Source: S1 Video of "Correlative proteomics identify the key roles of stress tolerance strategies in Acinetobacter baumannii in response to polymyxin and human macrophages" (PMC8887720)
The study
The authors use proteomics to study how the multidrug-resistant bacterium Acinetobacter baumannii AB5075, human macrophages and the antibiotic polymyxin B affect one another, then test bacterial transposon mutants, including one in the stringent-response gene spoT, with and without the drug.

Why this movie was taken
It is the no-drug, wild-type control in a set of six movies (wild type or spoT mutant; 0, 0.25 or 0.5 mg/L polymyxin B). Only bacteria are present, with no macrophages. Log-phase cells in RPMI 1640 medium with HEPES and 10% heat-inactivated serum were put in a channel slide at 37°C on a Leica DMi8 inverted microscope, 20× objective. No fluorescent marker is described; the image is greyscale, a single field, with black side borders. One image every 10 min for 24 h; video plays at 7 frames per second. A clock in seconds is printed at lower left. No scale bar is visible. Cell number and cell area were measured in ImageJ.

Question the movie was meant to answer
What happens to the number and size of untreated wild-type cells over 24 h, as a baseline for the other conditions?

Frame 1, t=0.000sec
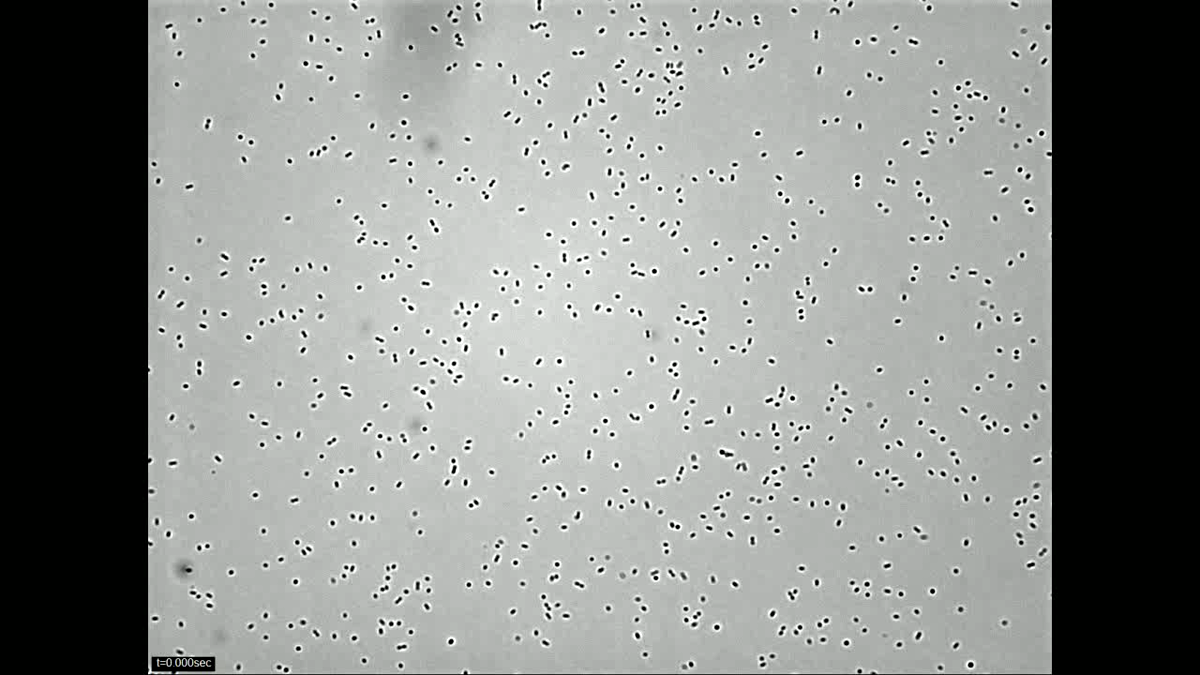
The system is a population of *Acinetobacter baumannii*, a non-flagellated Gram-negative coccobacillus, growing without host cells or drug. Each cell normally elongates by inserting peptidoglycan into its wall, copies and segregates its chromosome, then builds an FtsZ-guided septum and splits in two, so cell size reflects the balance between growth and division. RPMI supplies amino acids, glucose and salts, with amino acids probably the main fuel; heat inactivation removes serum complement activity, though serum proteins such as transferrin probably still restrict iron. SpoT helps set that balance through (p)ppGpp, the alarmone that slows ribosome production when nutrients run short. In many relatives SpoT both makes and degrades it, but in *A. baumannii* SpoT only degrades it and RelA makes it (PMC9974481, PMC12742793). Polymyxin B would attack the lipid A of the outer membrane; here the envelope is unchallenged, so the movie tests how far intact cells multiply, and at what size, before space, nutrients or oxygen limit them.

At the start, about 800 cells lie scattered near the channel floor with much open space between them. Most are already compact, dot-like or short single cells, while about a third are clearly longer, many pinched at the middle or sitting as end-to-end pairs, as expected of a log-phase inoculum caught at different stages of division. A few blurred cells probably have not settled. No filaments, large clusters or obvious ghosts are apparent, but one frame cannot show growth rate.

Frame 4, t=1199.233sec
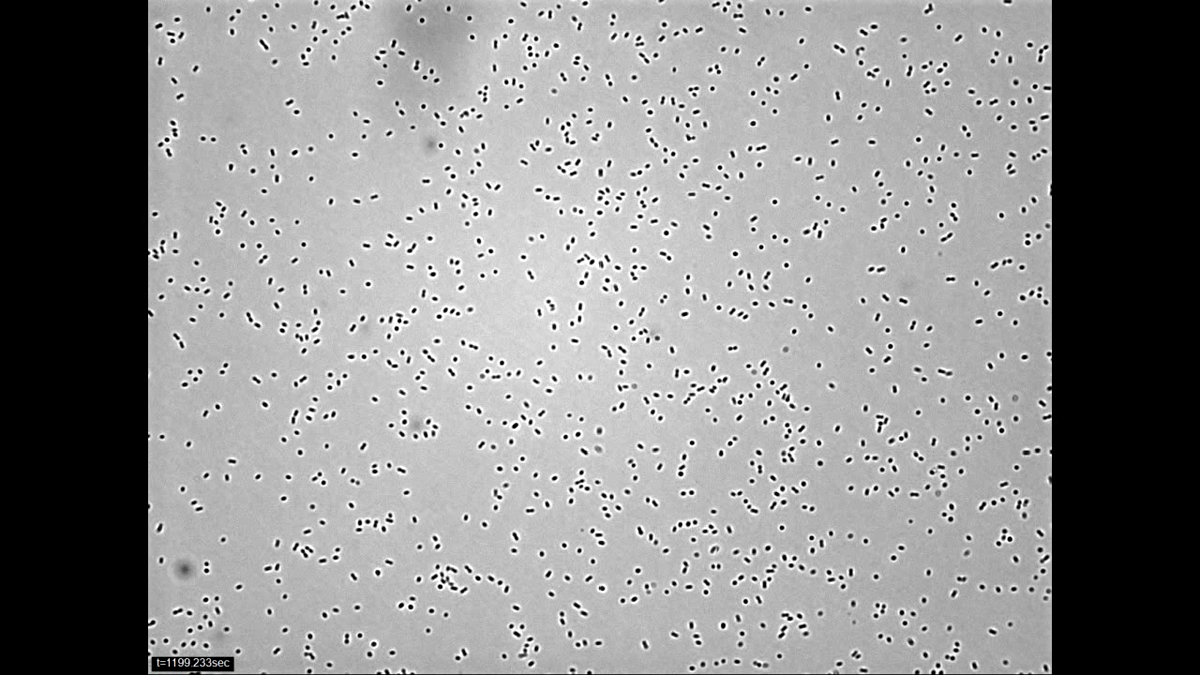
The population is already growing: over 20 minutes the cells on the channel floor rise from about 820 to nearly 1,200, a gain of more than 40%, with an increase at each 10-minute step. Division is probably nearly all of it, because elongated, pinched and paired cells stay common, at about a third or more of the cells, so growth and septation continue with little or no lag after transfer to RPMI and serum. Settling from the medium above could add some cells, since a few blurred ones are still present. It seems small, though: in the companion movies with polymyxin B, where cells do not multiply at first, the number on the floor stays almost flat over the same period.

Cell size stays much the same, with no filaments, which suggests that elongation and division remain balanced.

The cells are not firmly attached. Almost none can be matched to its earlier position, and the field holds loose groups rather than tight microcolonies, so daughters probably separate and disperse. Brownian motion and slow fluid drift could explain this; pilus-driven twitching is possible, but 10-minute sampling cannot tell.

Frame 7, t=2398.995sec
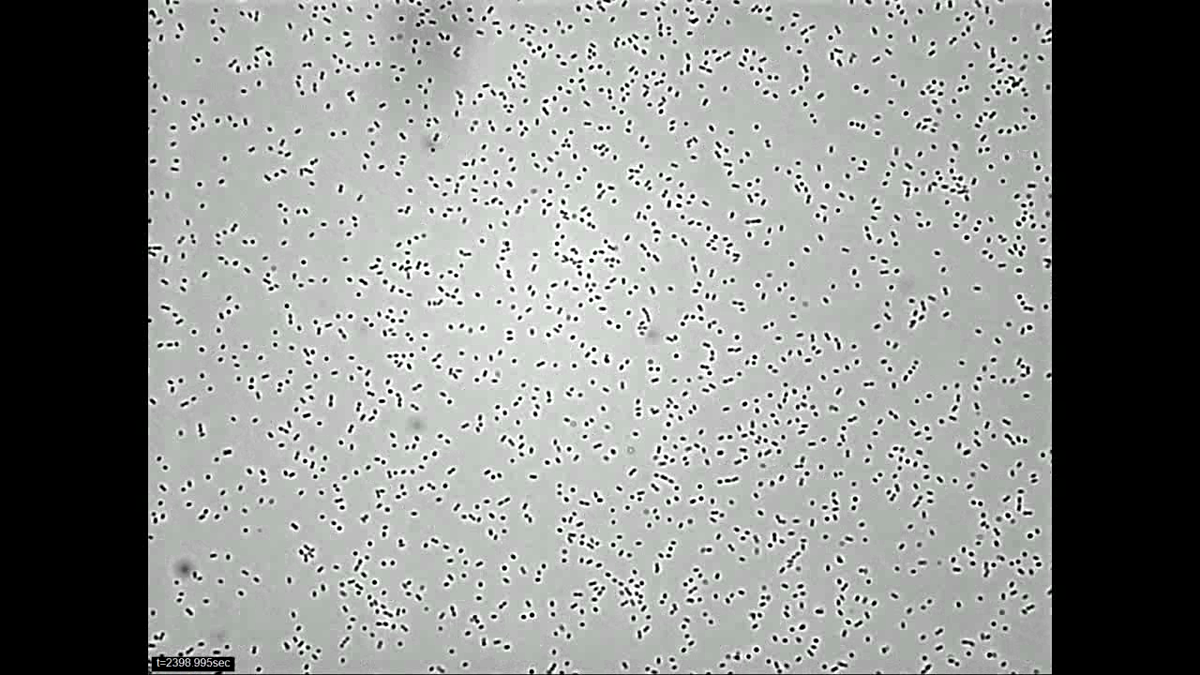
The population keeps multiplying, and the number of cells on the channel floor rises by nearly 60% in these 20 minutes, with gains in both 10-minute steps. Together with the earlier rise, this puts the apparent doubling time near 33 minutes, plausible for fast-growing *A. baumannii* at 37°C, with settling probably a small part of it. Such growth suggests that amino acids, glucose, oxygen and iron are not yet strongly limiting. (p)ppGpp is therefore probably low, leaving ribosome production high, but nothing here reports it directly.

Compact cells still mix with pinched cells and pairs in about the same proportion, and no filaments appear, so septation seems to be keeping pace with elongation. Mean cell size shows no shift.

Daughters continue to disperse: cells change places between images and gather only in loose groups, filling open ground instead of building microcolonies. One or two pale, ring-like cells are visible; they could be out of focus or damaged, and are too few to indicate population-wide death.

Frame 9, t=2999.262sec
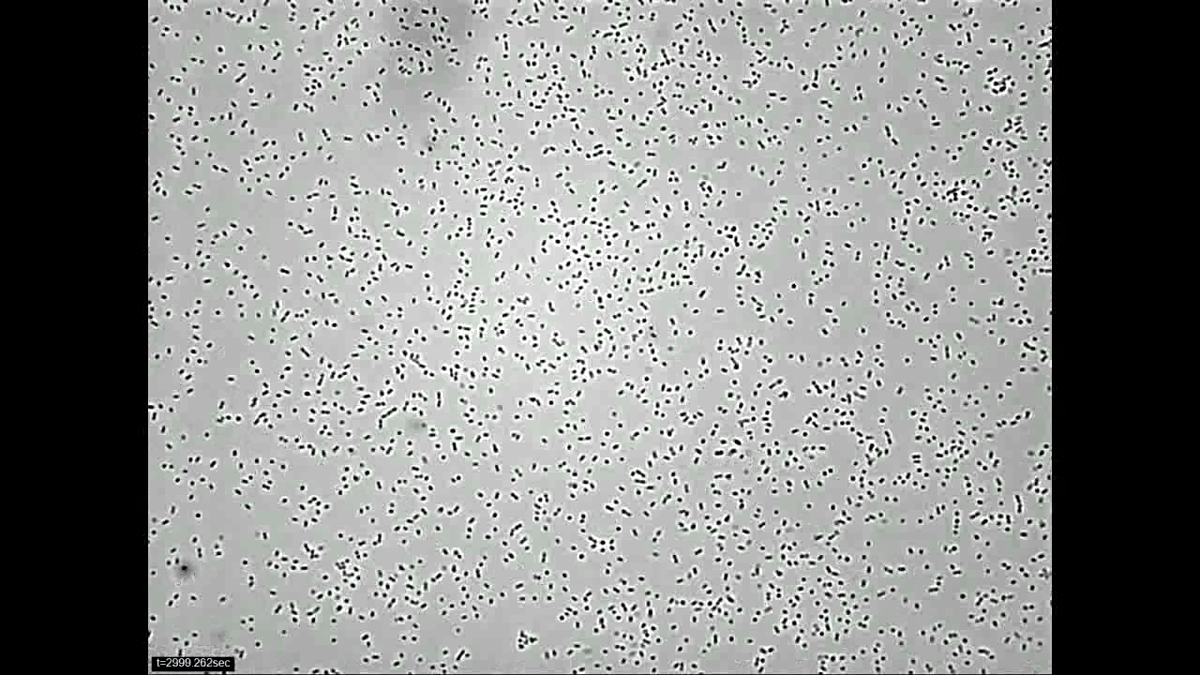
The population is still in what looks like exponential growth: cells on the channel floor rise by about a quarter in these 10 minutes, slightly above what a 33-minute doubling predicts. Crowding or nutrient depletion has therefore not visibly slowed division. Settling could still contribute a little, since a few grey, defocused cells remain above or below the main layer.

Compact cells, pinched cells and end-to-end pairs persist, with a few short chains of three or four, probably sisters that have divided but not yet separated. Many cells look round; some may be newborn, and others may be short rods seen end-on, which would make their measured area too small. Mean size has not changed.

Cells have again rearranged, and the denser patches are loose neighbourhoods with gaps between cells, so daughters still seem to disperse. The pale ring-like cells are no longer where they were, but nearly every cell has moved, so this says nothing about lysis.

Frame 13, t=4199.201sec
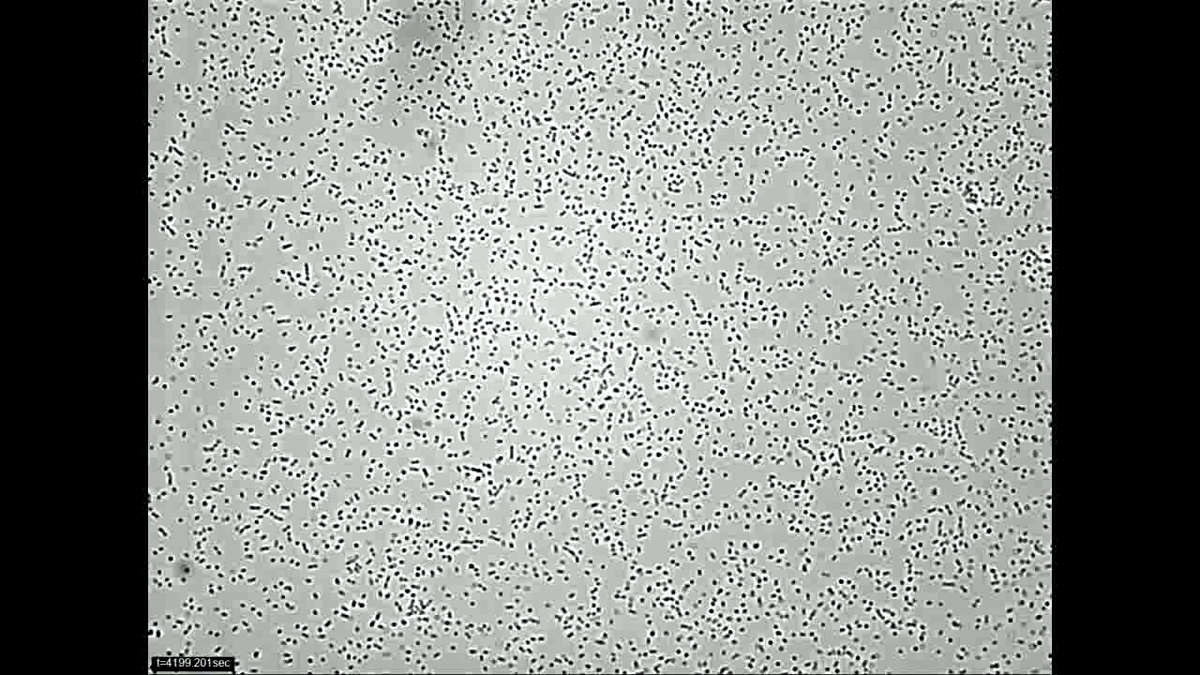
The population keeps growing with no visible slowing: over these 20 minutes the cells on the channel floor rise by about 60%, in both 10-minute steps, to between four and five times the starting number. That is an apparent doubling time of about 30 minutes, so growth is at least as fast as in the first 40 minutes. Continued pinched cells and pairs point to division as the main source, with settling at most a small addition.

Cell size and shape hold steady. Long, pinched and paired cells remain about as common as they were, and the typical cell covers the same area, so elongation and division are still balanced and there is no sign of the smaller daughters that bacteria often make when nutrients begin to fall. Oxygen and amino acids are therefore probably still sufficient, and (p)ppGpp probably still low, though neither is measured.

Cells have again rearranged, and open ground has filled fairly evenly, so daughters still disperse instead of forming microcolonies.

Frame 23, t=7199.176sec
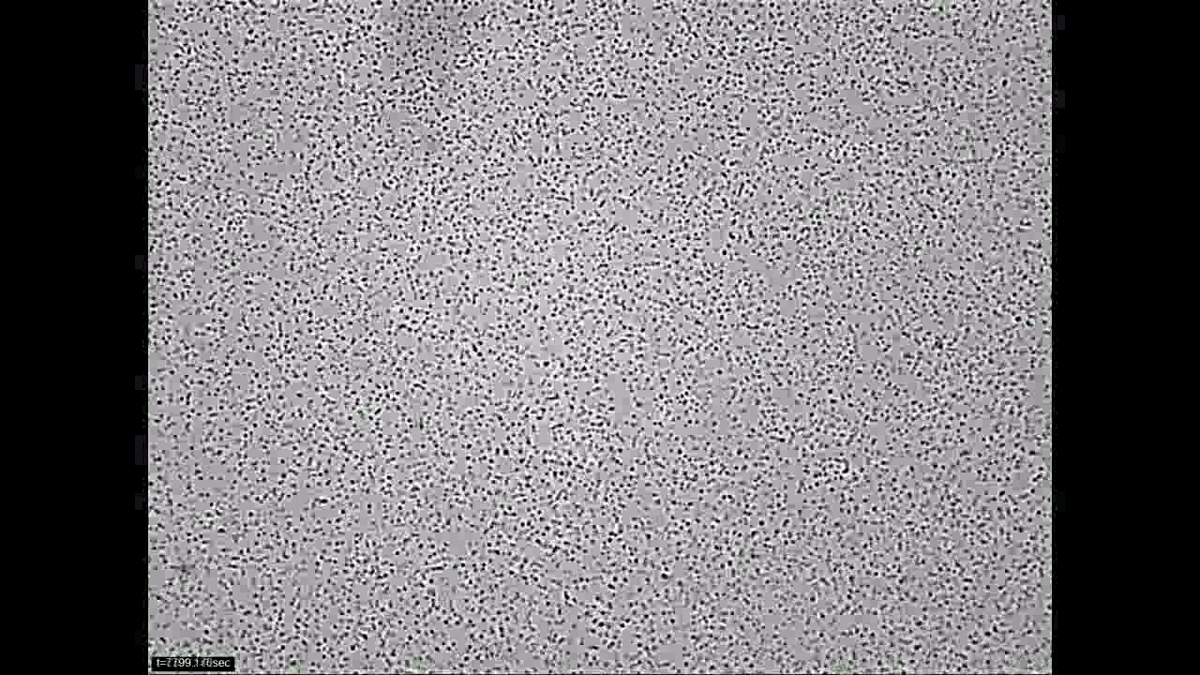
The population leaves exponential growth in this hour, while it becomes a dense, nearly even layer. Cells on the channel floor rise to about twice their number, perhaps two and a half times allowing for overlap, where a 33-minute doubling would give three and a half. The slowing is progressive: about 20-30% in the first 10 minutes, in line with the earlier rate and similar all across the field, then under 20%, about 10%, and only about 4% in each of the last two steps. Overlap hides only a modest share at this density, so the division rate in the layer has probably fallen. Oxygen or amino acids may be running down, and RelA-made (p)ppGpp could be slowing ribosome production, but nothing here reports either; daughters staying suspended above the floor would also lower the count.

Most cells look smaller, but much of that is fading contrast: each cell is about a third paler against its surroundings. The proportion of elongated cells is almost unchanged, and measured against its own darkness the typical cell is within about 5% of its earlier size. A few thin, longer profiles appear, probably unseparated pairs or chains.

Remaining gaps are small and scattered, so daughters still mix without forming microcolonies. No widespread lysis is apparent.

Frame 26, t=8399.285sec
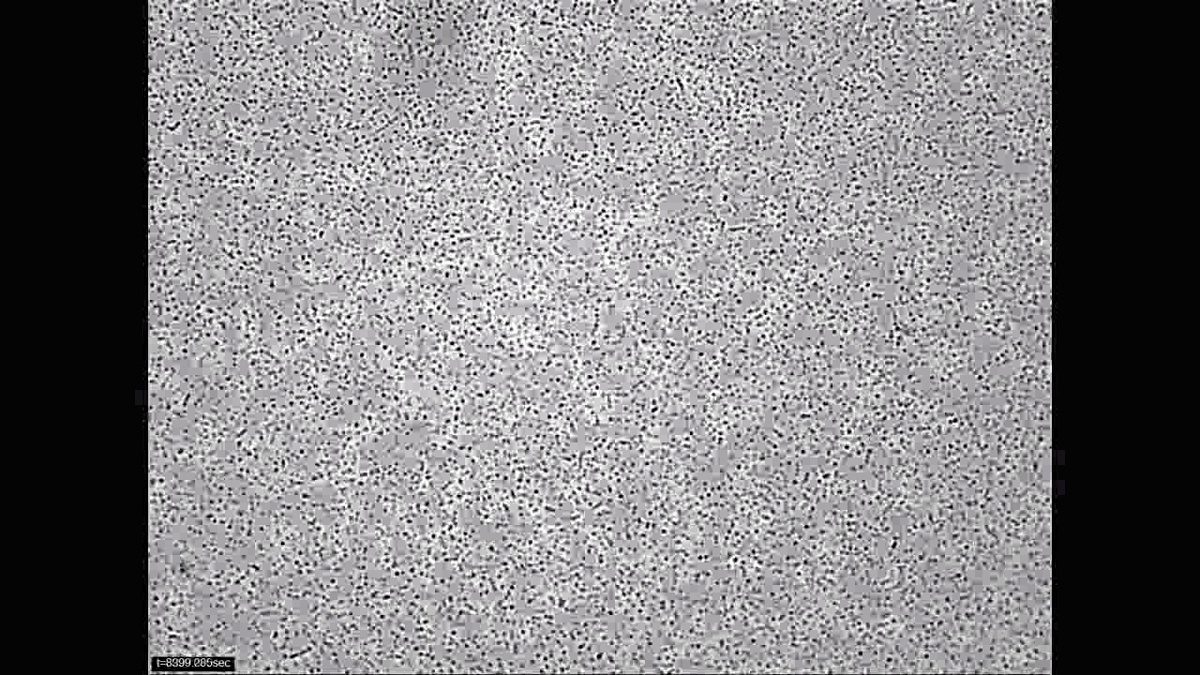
The population is still dividing, but the crowded layer gains only about 3% in these 20 minutes, where a 33-minute doubling would add about half. Partway through, when outlines are clearest, many cells are short rods, pinched cells and end-to-end pairs, with a few short chains, so septation had been under way, but new cells are no longer accumulating on the floor at the earlier rate.

The slower gain could reflect early oxygen or amino-acid limitation, or daughters that stay suspended above the floor. Overlap alone is a poor explanation, because cells cover only about a fifth of the ground.

In that clear view the cells keep the shape they had while growing fast: about a third are elongated, and the typical cell has nearly the same size once each is measured against its own darkness. They look smaller again by the end only as contrast drops, so shrinkage cannot be inferred, and there is no need to invoke rising (p)ppGpp to explain it.

Cells have rearranged again and the gaps between them are small and scattered, so most remain loosely held. No filaments or widespread lysis are evident.

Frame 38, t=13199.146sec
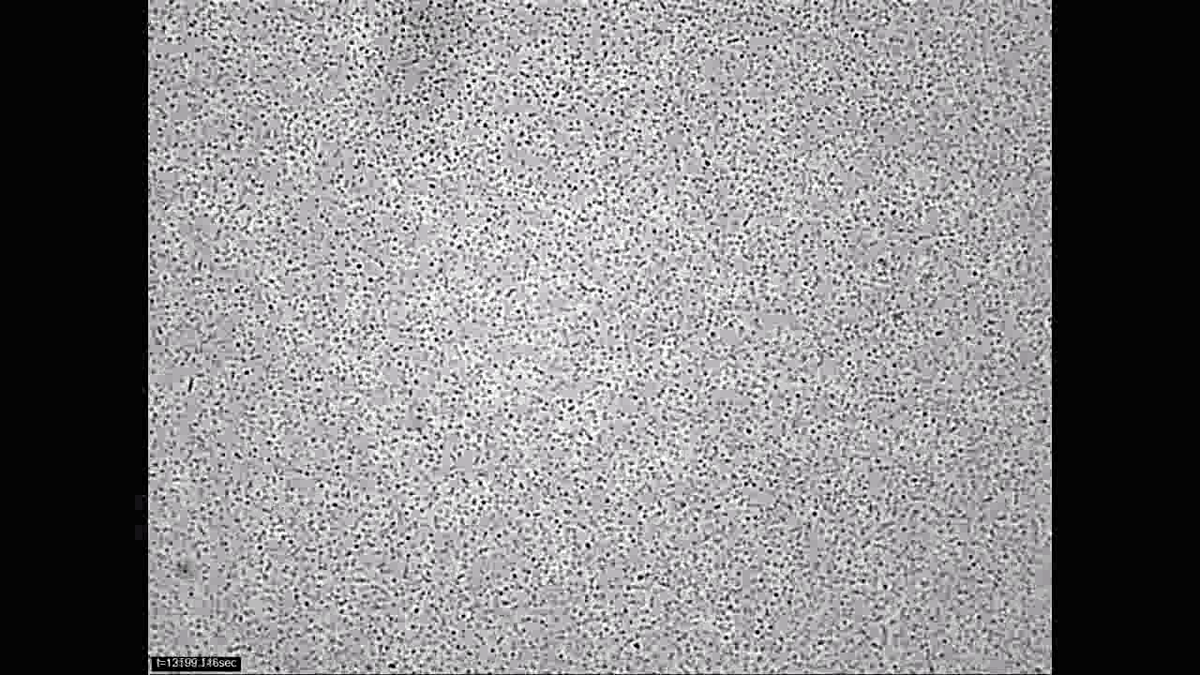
The population has stopped accumulating in the visible layer. Over these 70 minutes a 33-minute doubling would have given more than four times as many cells, yet the count stays within a few percent of where it began.

Oxygen is a likely limit, because *A. baumannii* respires aerobically and a dense layer in a closed channel could consume oxygen faster than it diffuses in. Amino acids may also be running down; they are probably the main fuel, since many strains use glucose poorly. Such limits would favour (p)ppGpp accumulation through RelA and slower ribosome production, but this is inferred. Alternatively, growth could continue among cells suspended above the floor: cells lose about a further fifth of their contrast between the two clearest views, which light scattered by a cloudier medium could cause. Cells hidden within the layer are a weaker explanation, since open spaces remain.

Most cells look like dots or very short rods, but most did from the start, and the proportion of longer cells has not fallen. Size measured against each cell's own darkness is unchanged, so the finer grain comes mainly from lost contrast, not from smaller cells. No filaments, compact microcolonies or widespread lysis are visible.

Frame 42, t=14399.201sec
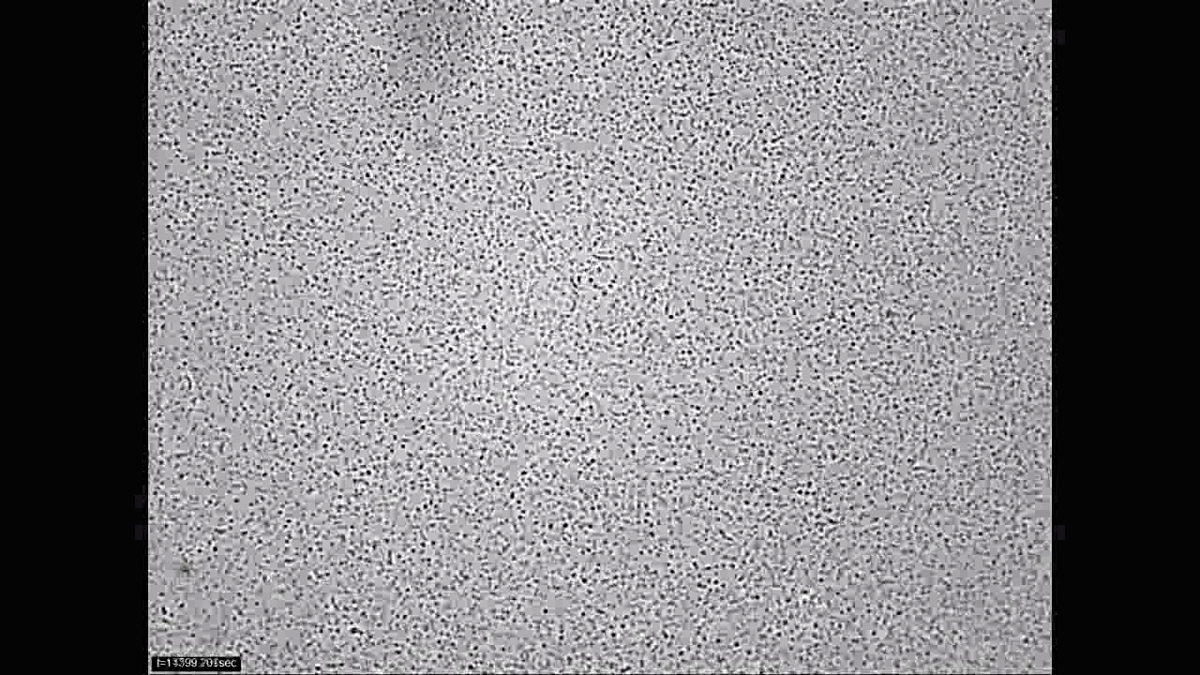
The population shows no rise in countable cells over these 20 minutes, although the early 33-minute doubling would predict about half as many again. The small change in grain is within the fluctuation in image detail. This fits growth slowing as oxygen or amino acids run down, but does not show that division has stopped. Daughters could be hidden by overlap or be accumulating in the medium above, where they would scatter light and might contribute to the low contrast.

Cells still change places between successive images, so even at this density most are not locked into a biofilm. Brownian motion or slow fluid flow is probably enough to move them.

Most profiles remain dots or short rods, with some rods and possible pairs still present, so a little division may continue. No filaments or widespread lysis appear, and cell size shows no further change.

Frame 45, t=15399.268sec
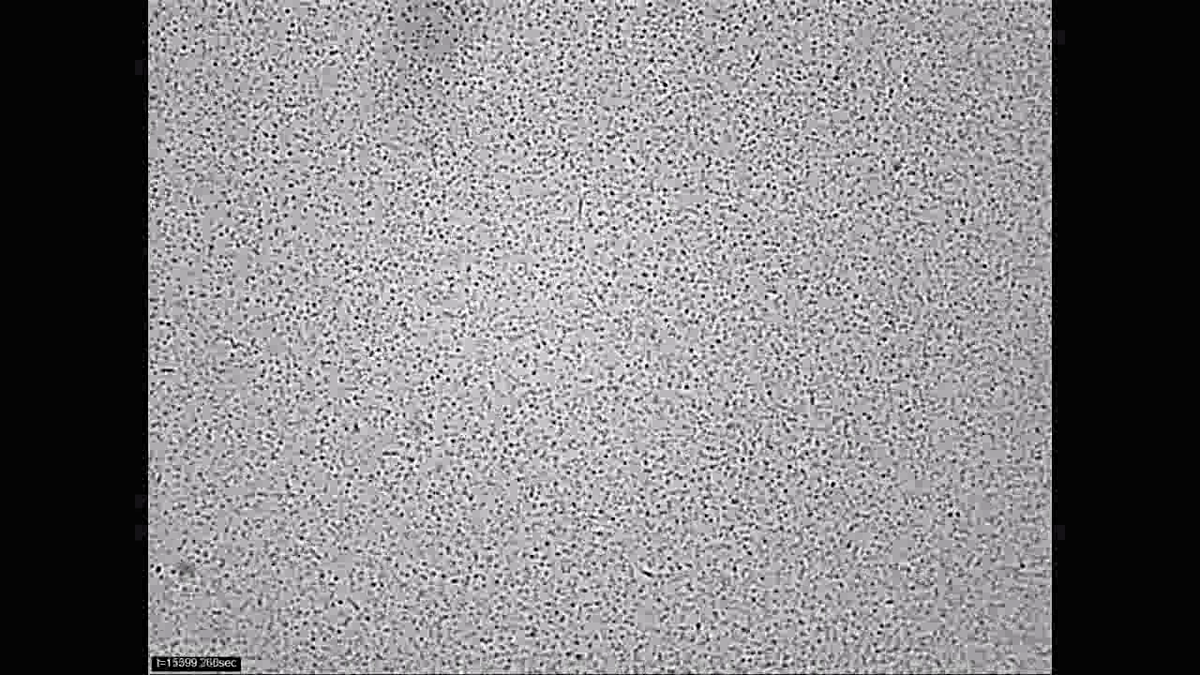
The population stays on its apparent plateau: over about 20 minutes (the printed clock is hard to read), the layer shows no clear rise in countable cells, and its texture changes no more than image detail fluctuates. Another interval without visible gain strengthens the case that net growth has slowed, probably through oxygen or amino-acid limitation, but division balanced by cells leaving for the medium above, or hidden by overlap, would look the same.

Most cells remain dots or very short rods, and a further change in size cannot be claimed. A handful of longer, thin profiles now stand out, one near the centre and a slightly curved one lower down. They could be unseparated daughters in a chain, occasional cells that elongated without dividing, or neighbours aligned by chance; so few do not indicate a general septation block.

Cells still exchange places between images, so the layer remains loose, with no widespread lysis evident.

